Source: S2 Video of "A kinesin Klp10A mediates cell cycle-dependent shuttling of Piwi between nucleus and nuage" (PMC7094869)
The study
The authors work on male germ cells of the Drosophila testis, germline stem cells (GSCs) and their dividing descendants, spermatogonia (SGs). They ask how proteins of the piRNA pathway, which silences transposons, behave through the cell cycle, and what Klp10A, a microtubule-depolymerizing kinesin, has to do with it.

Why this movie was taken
It is the klp10A-knockdown counterpart of a wild-type movie. klp10A RNAi is driven in the germline only; testis tips are filmed live ex vivo at room temperature by confocal microscopy. The caption names a GSC (bottom left) and an SG (upper right). Right panel: GFP-Piwi (green) and mCherry-Vasa (red; Vasa is a component of nuage, a cytoplasmic granule compartment), overlap yellow. Left panel: greyscale, unlabelled, apparently GFP-Piwi alone. Somatic nuclei can also be Piwi-positive. Z-stacks of 11 steps, 0.5 µm apart. The printed clock, apparently min:sec, runs from -19:28 to 35:27; 0 is anaphase B onset. Scale bar 5 µm (first frame).

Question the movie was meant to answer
In germ cells depleted of klp10A, where are Piwi and Vasa before, during and after division, and how does their distribution change over time?

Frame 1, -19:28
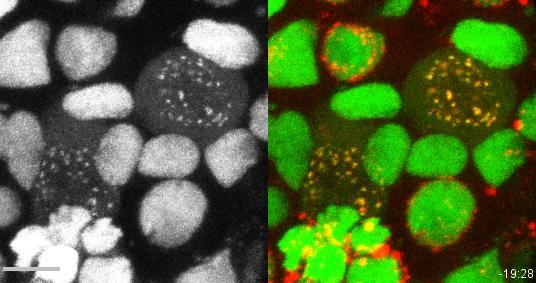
This is the apex of a testis, where GSCs attach to the somatic hub and spermatogonia divide inside somatic cyst cells. The tightly packed, strongly Piwi-positive nuclei beside the GSC are probably the hub. In interphase germ cells, Piwi normally sits in the nucleus, where it directs piRNA-guided transposon silencing, while Vasa marks nuage at the cytoplasmic face of the nuclear envelope, where piRNA precursors and transposon transcripts are processed. Several neighbours show this arrangement, with a Piwi-filled nucleus rimmed by Vasa granules; Piwi-filled nuclei without a rim may be somatic.

Division disrupts that separation, because nuclear proteins can mix with the cytoplasm once the envelope becomes permeable. The movie tests where Piwi and Vasa go, and whether they separate again, when germ cells lack the microtubule depolymerizer Klp10A. The soma keeps its Klp10A.

The GSC and the SG already appear to be in mitosis, about 19 minutes before anaphase B. Neither has a Piwi-filled nucleus; instead, dim Piwi spreads through each cell, with many small foci around the cell interior. Those foci also contain Vasa, so Piwi and a nuage component share granules at this stage. One frame cannot show whether Piwi moved into them at mitotic entry or was there before, nor whether losing Klp10A changed this.

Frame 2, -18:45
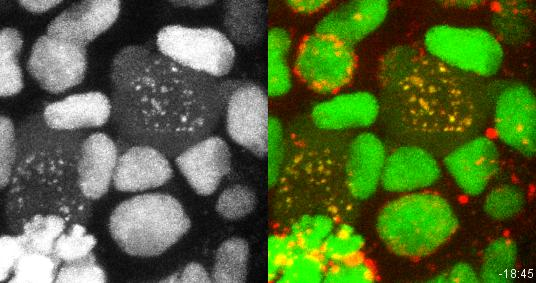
Both germ cells hold their mitotic state over these 43 seconds. In the GSC and the SG, dim Piwi still fills the cell and Vasa still shares the Piwi foci, so the mixed granules persist for at least this long rather than being a momentary overlap. Neither cell has begun to rebuild a Piwi-filled nucleus or separate into two halves. The neighbouring nuclei shift and change outline together because the tissue and focal plane moved, so changes in individual foci cannot be read as granules fusing or dissolving.

The granules are not free throughout the cytoplasm. In the SG they stay in a central zone, some lined up along its lower edge, while the outer cytoplasm has almost none. They probably remain held near remnants of the nuclear envelope or membranes around the spindle, since Drosophila cells often keep such membranes during mitosis. No envelope or spindle marker is present to test that.

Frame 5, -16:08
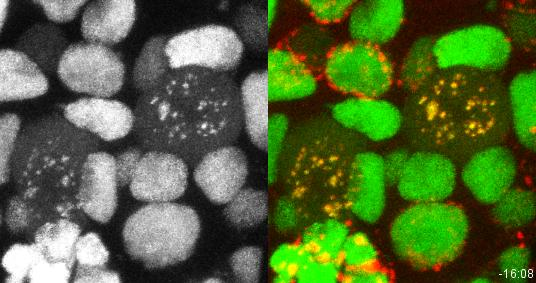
The SG's mixed granules are regrouping inside its still-undivided cell. They were scattered through the central zone, but a larger Piwi- and Vasa-positive clump is present on one side by -17:35 and stays there. By -16:08 a second loose group lies opposite, with a sparser band between them. The clump's persistence through tissue drift argues against flicker, though a shift in focal plane could have brought part of it into view. The granules may be sticking together, or being carried or corralled toward opposite sides by the spindle and its membranes, with chromosomes perhaps occupying the gap. Without a spindle or DNA marker, neither is proven.

The GSC shows no comparable two-group arrangement. Its granules, some in an arc around the cell interior, remain small apart from a few larger ones near the probable hub. In both cells Piwi and Vasa stay together, dim Piwi still fills the cytoplasm, and no Piwi-filled nucleus returns. Regrouping therefore does not separate the two proteins.

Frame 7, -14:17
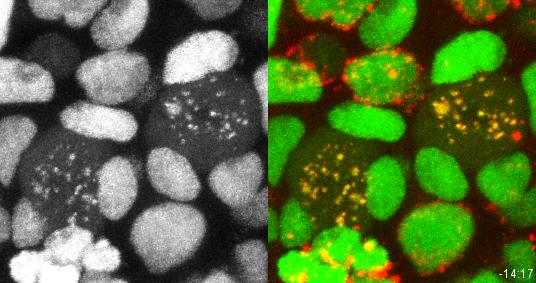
Both germ cells remain undivided in mitosis, and the SG's mixed granules have not gone on separating into two groups. Its large Piwi- and Vasa-positive clump persists at one side, now broader and looser-edged, but small granules partly bridge the formerly sparse band to the opposite group. This weakens my earlier suggestion that spindle or chromosomes were sorting granules to opposite sides. The clump is more convincing: probably several granules gathered or stuck together, though individual fusions cannot be resolved. A nearby interphase nucleus now shows Vasa foci across its face as well as its rim, so the optical plane has probably shifted, which could itself have altered the apparent grouping.

In the GSC, granules remain mostly small and scattered, some in a chain toward the probable hub. Vasa still accompanies Piwi in both cells' granules; one Vasa-rich, Piwi-poor focus lies at the SG's edge, but could belong to a neighbour. Piwi has not returned to a nucleus, so the mixed state has now lasted over five minutes.

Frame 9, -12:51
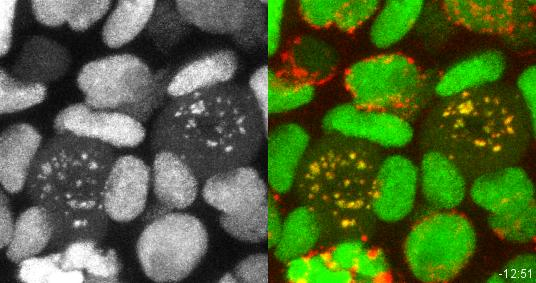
Both germ cells remain undivided, with their mixed granules now lying around a sparser interior. In the SG, granules form a loose, incomplete ring around a central patch where even the dim Piwi is slightly darker. Condensed chromosomes or the spindle probably occupy that patch and exclude granules, while surrounding membranes hold them at its border; without DNA or membrane markers this is a guess. The ring fits this better than my earlier idea of sorting to two opposite sides. However, neighbouring nuclei change size and brightness together, so a new optical plane may have exposed an arrangement that was already there.

The SG's large clump persists and looks like several packed granules. In the GSC, some granules on the side facing the probable hub are now short bars or rows, which suggests they line a surface or stick end to end. Vasa still accompanies Piwi in both cells, and neither has regained a Piwi-filled nucleus. The Vasa-rich focus at the SG's edge is gone from view, so its ownership stays unresolved.

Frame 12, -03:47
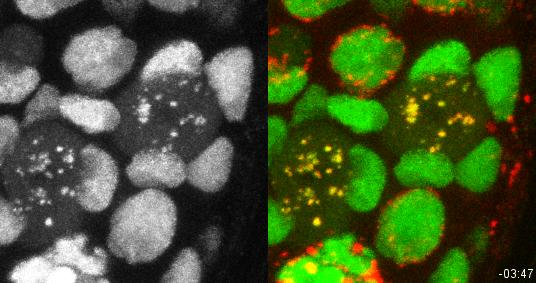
The mixed granules now lie mainly on opposite sides of each germ cell, and both cells are still undivided as the movie's anaphase B mark approaches. In the GSC, one group faces away from the probable hub and another lies toward it, with a sparser band between. This split is present at -07:16 and again at -03:47 despite tissue drift, which revives the side-to-side sorting I had set aside for a ring. The SG also keeps its clump on one side, now more compact, opposite a short chain, with a few single granules between and others near the edge.

Chromosomes at the metaphase plate probably occupy the sparser band, while spindle-associated membranes or microtubules hold granules toward the poles; without those markers this remains a guess. The SG has fewer distinct granules in this plane, from about 27 at the start to about 11 now, and their typical size is larger, consistent with gradual clustering, though focal shifts could hide some. Vasa still accompanies Piwi and no Piwi-filled nucleus has returned, so regrouping leaves their composition mixed.

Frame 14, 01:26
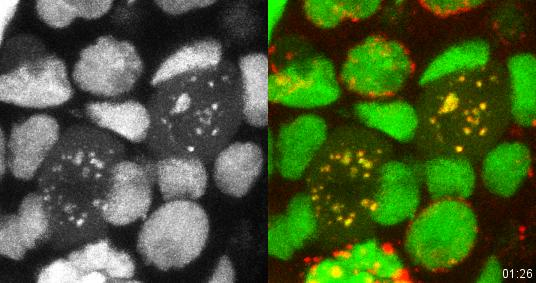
Neither germ cell has visibly begun to elongate at 01:26, although the clock marks anaphase B onset at 00:00. The image stamped 00:00 is identical to the one stamped -03:47, so this interval adds only one new view and the exact start of spindle elongation is not captured. The clock does not say which cell it refers to.

In the GSC, the mixed granules now look like parts of a ring around a round interior where both the dim Piwi and the Vasa haze are slightly darker. Condensed chromosomes and the spindle probably fill that interior, with granules lining the membranes around it. This fits better than sorting to two poles, because granules also lie along the side between the two groups.

The SG's large clump looks like one compact body, suggesting its granules are packed together or merging, while those opposite remain separate. Neighbouring nuclei have shifted and changed outline, so a new focal plane could contribute.

Vasa still accompanies Piwi, and no Piwi-filled nucleus has returned.

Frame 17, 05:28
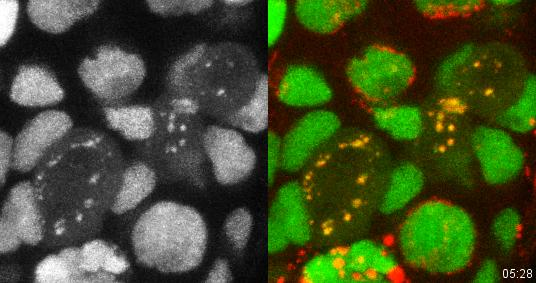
The SG is dividing: it elongates by 02:55, narrows at its middle by 04:25, and is two lobes by 05:28. An actomyosin ring probably drives the furrow; sister germ cells normally stay linked by a ring canal. This timing shows that the clock's zero refers to the SG.

The SG's mixed granules are not carried to its poles. They gather around the middle, with the large clump at the constriction itself at 05:28, so it cannot yet be assigned to either daughter. Most of the separate bright granules lie in the lobe nearer the GSC and a few in the far lobe, though granules outside this plane may be missed. Midzone microtubules may hold them: in the wild-type SG movie of the same study granules also collect around the middle of the dividing cell. The clump looks lobed again, which weakens my suggestion of merging.

The GSC, still undivided, has now elongated too, and its granules line a long oval interior, probably membranes around its lengthening spindle. It therefore follows the SG by a few minutes.

Vasa still accompanies Piwi, and no lobe has a Piwi-filled nucleus, so cleavage precedes any visible nuclear return.

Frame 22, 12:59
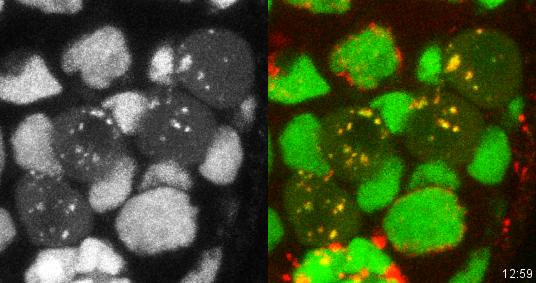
The GSC has now divided, several minutes after the SG. It is still long and undivided at 06:38, has a clear waist by 09:37, and by 11:54 is two rounded cells. One daughter sits against the probable hub and the other lies away from it, as expected when a spindle points at the hub so that one daughter keeps niche contact and the other, a gonialblast, differentiates. Klp10A-depleted GSCs often make a smaller gonialblast (PMC5235350), but no strong size difference is obvious in this plane.

Both GSC daughters inherit mixed granules in broadly similar numbers, about ten to twelve in view. In the outer one they border a round patch where dim Piwi is darker, perhaps chromosomes or an early nucleus that has not yet imported Piwi.

The SG daughters round up, with a few elongated granules strung between them at 09:37 and 11:54, probably along midzone microtubules or through the bridge. The large clump, which sat at the constriction, ends up in the daughter farther from the GSC.

Vasa still accompanies Piwi, and no daughter has a Piwi-filled nucleus, even 13 minutes after SG anaphase B.

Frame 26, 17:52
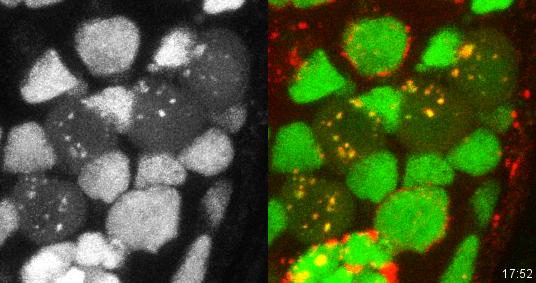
The far SG daughter shows the first hint of Piwi returning to a nucleus, while the other three daughters stay in the mixed state. A round interior slightly richer in Piwi than the rim of the cell emerges there at 16:32-17:52, far dimmer than an interphase nucleus. Cutting the cell in two was therefore not enough to restore import at once; probably the new nucleus needs time to become import-competent.

Both GSC daughters are at an earlier stage. The dark, round Piwi-poor patch is clear in the hub-side daughter at 15:32, and in each daughter it largely evens out with the cytoplasm by 17:52. A nucleus there may be admitting enough Piwi to match its surroundings, but focal drift could also erase the contrast. The near SG daughter has no visible enrichment.

Dim Piwi still fills each cell and Vasa accompanies it in the granules. The far SG daughter's clump persists, though looser and fainter, and several granules remain on the near daughter's side facing its sister, probably near their bridge. A neighbouring interphase germ cell keeps Piwi in its nucleus and Vasa around the rim, so the separated state is possible in this tissue.

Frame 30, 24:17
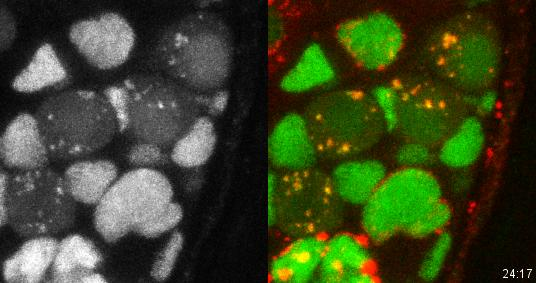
Piwi is returning to the nuclei of both SG daughters. The far daughter's faint Piwi-enriched interior strengthens by 19:46 and is a distinct round nucleus with granules beside it by 24:17; the near daughter's becomes detectable at 19:46 and stays fainter. Their new nuclear envelopes have probably become import-competent, so Klp10A depletion has not permanently blocked import. The nuclei remain far dimmer than interphase neighbours, so refilling is gradual.

The outer GSC daughter now has a round interior poorer in Vasa haze, bordered by granules and just richer in Piwi than its cytoplasm, so its nucleus is starting to import too. The hub-side daughter shows no nuclear enrichment. That lag fits the GSC's later division.

Granules still contain both proteins, but Piwi relative to Vasa has dropped by about 30 percent since before division, with the granules of the far SG daughter among the Vasa-richer ones. Piwi is probably starting to leave them, although focal shift could alter single granules.

The interphase nucleus nearest the probable hub becomes lobed yet keeps its Piwi and Vasa rim, suggesting deformation or a new optical plane rather than envelope breakdown.

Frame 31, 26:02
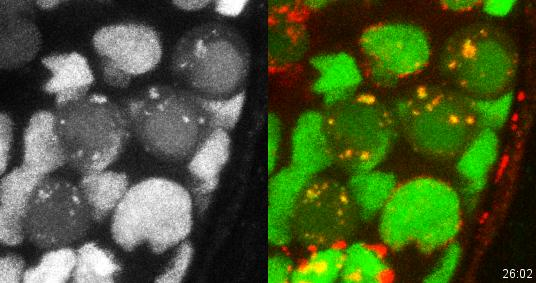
Nuclear refilling with Piwi is now clear in both SG daughters. The near daughter, only faintly enriched at 24:17, has a distinct round Piwi-rich nucleus, and the far daughter's nucleus stands out more sharply from its cytoplasm. Both remain dimmer than interphase neighbours, so import is probably still in progress. The neighbouring somatic nuclei change outline together, so a better-centred focal plane may account for part of this sharpening.

The outer GSC daughter follows: its round interior excludes Vasa haze and is now visibly richer in Piwi than its cytoplasm, though less so than the SG daughters' nuclei. The brighter crescent along its edge lacks Vasa granules and is probably an overlapping somatic nucleus. The hub-side daughter's interior only matches its cytoplasm.

Granules in all four daughters, mostly lying around or beside the nuclei, retain Piwi with Vasa, including the far SG daughter's clump. Their Piwi relative to Vasa holds near the reduced level of 24:17, still about two thirds or more of that before division. The returning nuclear pool has therefore thinned the granules' Piwi but has not emptied them.

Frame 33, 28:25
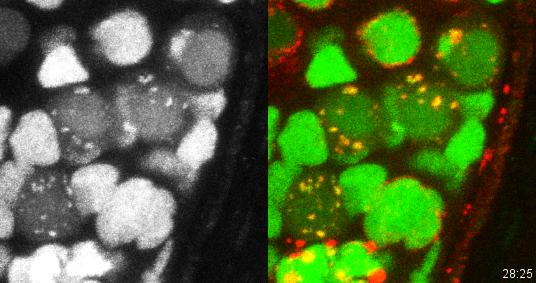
Piwi refilling now reaches all four daughters, with the hub-side GSC daughter last. The outer GSC daughter's nucleus, already enriched at 26:02, stands out further by 27:03 and still does at 28:25, with mixed granules around it. The hub-side daughter, flat at 26:02, shows a faint, blurred Piwi-richer interior at 27:03-28:25, with granules around and across its face. These sisters may be recovering at different rates, or the hub-side nucleus may lie partly outside this plane.

The far SG daughter's nucleus is sharper against its cytoplasm, consistent with continued import. The near daughter's nucleus has a blurrier edge, which probably reflects focus rather than Piwi loss, because new Piwi-positive bodies appear around it. These, and a patch beside the far daughter's clump, largely lack Vasa and are probably cyst-cell nuclei entering the plane, not Piwi released from granules.

Granules in all four daughters still contain Piwi with Vasa, so nuclear recovery and persistence of the mixed granules coexist, at least so far.

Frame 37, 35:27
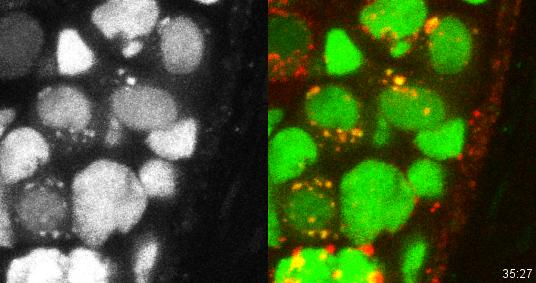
All four daughters now have distinct Piwi-refilled nuclei. The hub-side GSC daughter is last: its interior, faint at 28:25, is recognizable by 30:03 and clearly Piwi-enriched by 35:27. It therefore recovers late rather than failing to. The other three nuclei also contrast more with their cytoplasm, so import has probably drawn down the cytoplasmic pool, though they remain dimmer than interphase neighbours.

The granules lag behind. About 35 minutes after SG anaphase B, several still hold Piwi with Vasa at or near nuclear edges, including a bright pair beside the near SG daughter. Others look Vasa-rich with little Piwi, notably bars across that daughter's nucleus at 31:47 and 33:30 and much of the far daughter's clump at 35:27. Across the granules, Piwi relative to Vasa has fallen to about 60 percent of its value before division, so Piwi is leaving slowly, although nuclear Piwi beneath some of them could mask weak foci.

Separation is incomplete when the movie ends. In the study's wild-type SG movie, Piwi has almost vanished from the Vasa granules by 28:39, so for the SG the slow release probably reflects Klp10A loss.

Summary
In interphase neighbours, Piwi fills the germ-cell nucleus and Vasa marks nuage around it. The GSC and SG are already mitotic at -19:28, with dim Piwi throughout each cell and Piwi and Vasa sharing granules. These stay in an inner zone, probably held by membranes around the spindle, and the SG's partly gather into a clump by -17:35. The SG elongates by 02:55 and furrows at 04:25-05:28. The GSC elongates by 05:28, has a waist at 09:37 and is two cells by 11:54, one of them against the probable hub. All four daughters inherit mixed granules.

Cleavage does not itself restore the interphase layout. Piwi-enriched nuclei emerge in the SG daughters at about 17:52-19:46, in the outer GSC daughter at 24:17-26:02 and in the hub-side daughter at 27:03-30:03, probably as new nuclei become able to import Piwi. Meanwhile Piwi in the granules, relative to Vasa, declines slowly to about 60 percent of its earlier value, so several granules still hold both proteins at 35:27 and nuclear recovery runs ahead of granule separation.

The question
The movie answers it for division and after. During division, Piwi and Vasa share granules and Piwi is also diffuse (-19:28, -14:17, 05:28). Afterwards, Piwi returns to nuclei from about 18-20 minutes (clear by 24:17), yet several perinuclear granules retain both proteins at 35:27.

The study's wild-type SG movie separates what is normal from what is not. Wild-type SGs also have mixed granules, diffuse Piwi and a clump in mitosis, and their nuclei also refill, visibly by about 12-14 minutes. But their granules have lost nearly all Piwi by 28:39 and keep Vasa. The difference in klp10A-depleted SGs is thus mainly slow, incomplete removal of Piwi from nuage. For the GSC the comparison is weaker: a wild-type GSC filmed with tubulin still has a few Piwi foci about 31 minutes after anaphase, and here the GSC daughters are followed for only about 30 minutes after theirs began.

The state before division is inferred from interphase neighbours, because filming starts after both cells have entered mitosis. Whether granules formed then or earlier is unknown. The exact anaphase onset is also blurred, since the images stamped -03:47 and 00:00 are the same.

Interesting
First, the SG stays undivided for over 19 minutes before anaphase B, and the GSC until at least 06:38. Klp10A loss may delay chromosome alignment and hold the spindle checkpoint, giving granules longer to cluster. The long wait is clear if both were already mitotic, but its cause is a guess, because the wild-type SG movie also begins in mitosis, 10 minutes before anaphase B. Filming tubulin and histone markers from interphase in both genotypes, and arresting wild-type cells in metaphase, would test this.

Second, Piwi enrichment lags visible cleavage by roughly 12-15 minutes, and the hub-side GSC daughter appears a few minutes later than its sister. The SG nuclei also appear about 5 minutes later than in the wild-type SG movie, which could mean slower import or a clock offset. Import may restart on a timer that differs with fate. I am fairly sure of the lag, but less of the sister and genotype differences because focus drifts and each is one example. A lamin marker and a generic nuclear-import reporter, followed in many GSC pairs, would test it.

Third, the SG's large clump sits at the constriction and then passes to one daughter. Sisters may therefore receive unequal piRNA machinery, perhaps by chance. Clumps also occur in wild-type SGs, so this need not depend on Klp10A. The clump's inheritance is fairly clear, but total dosage is not. Measuring granule content through full z-stacks over many divisions would show whether the bias is real.

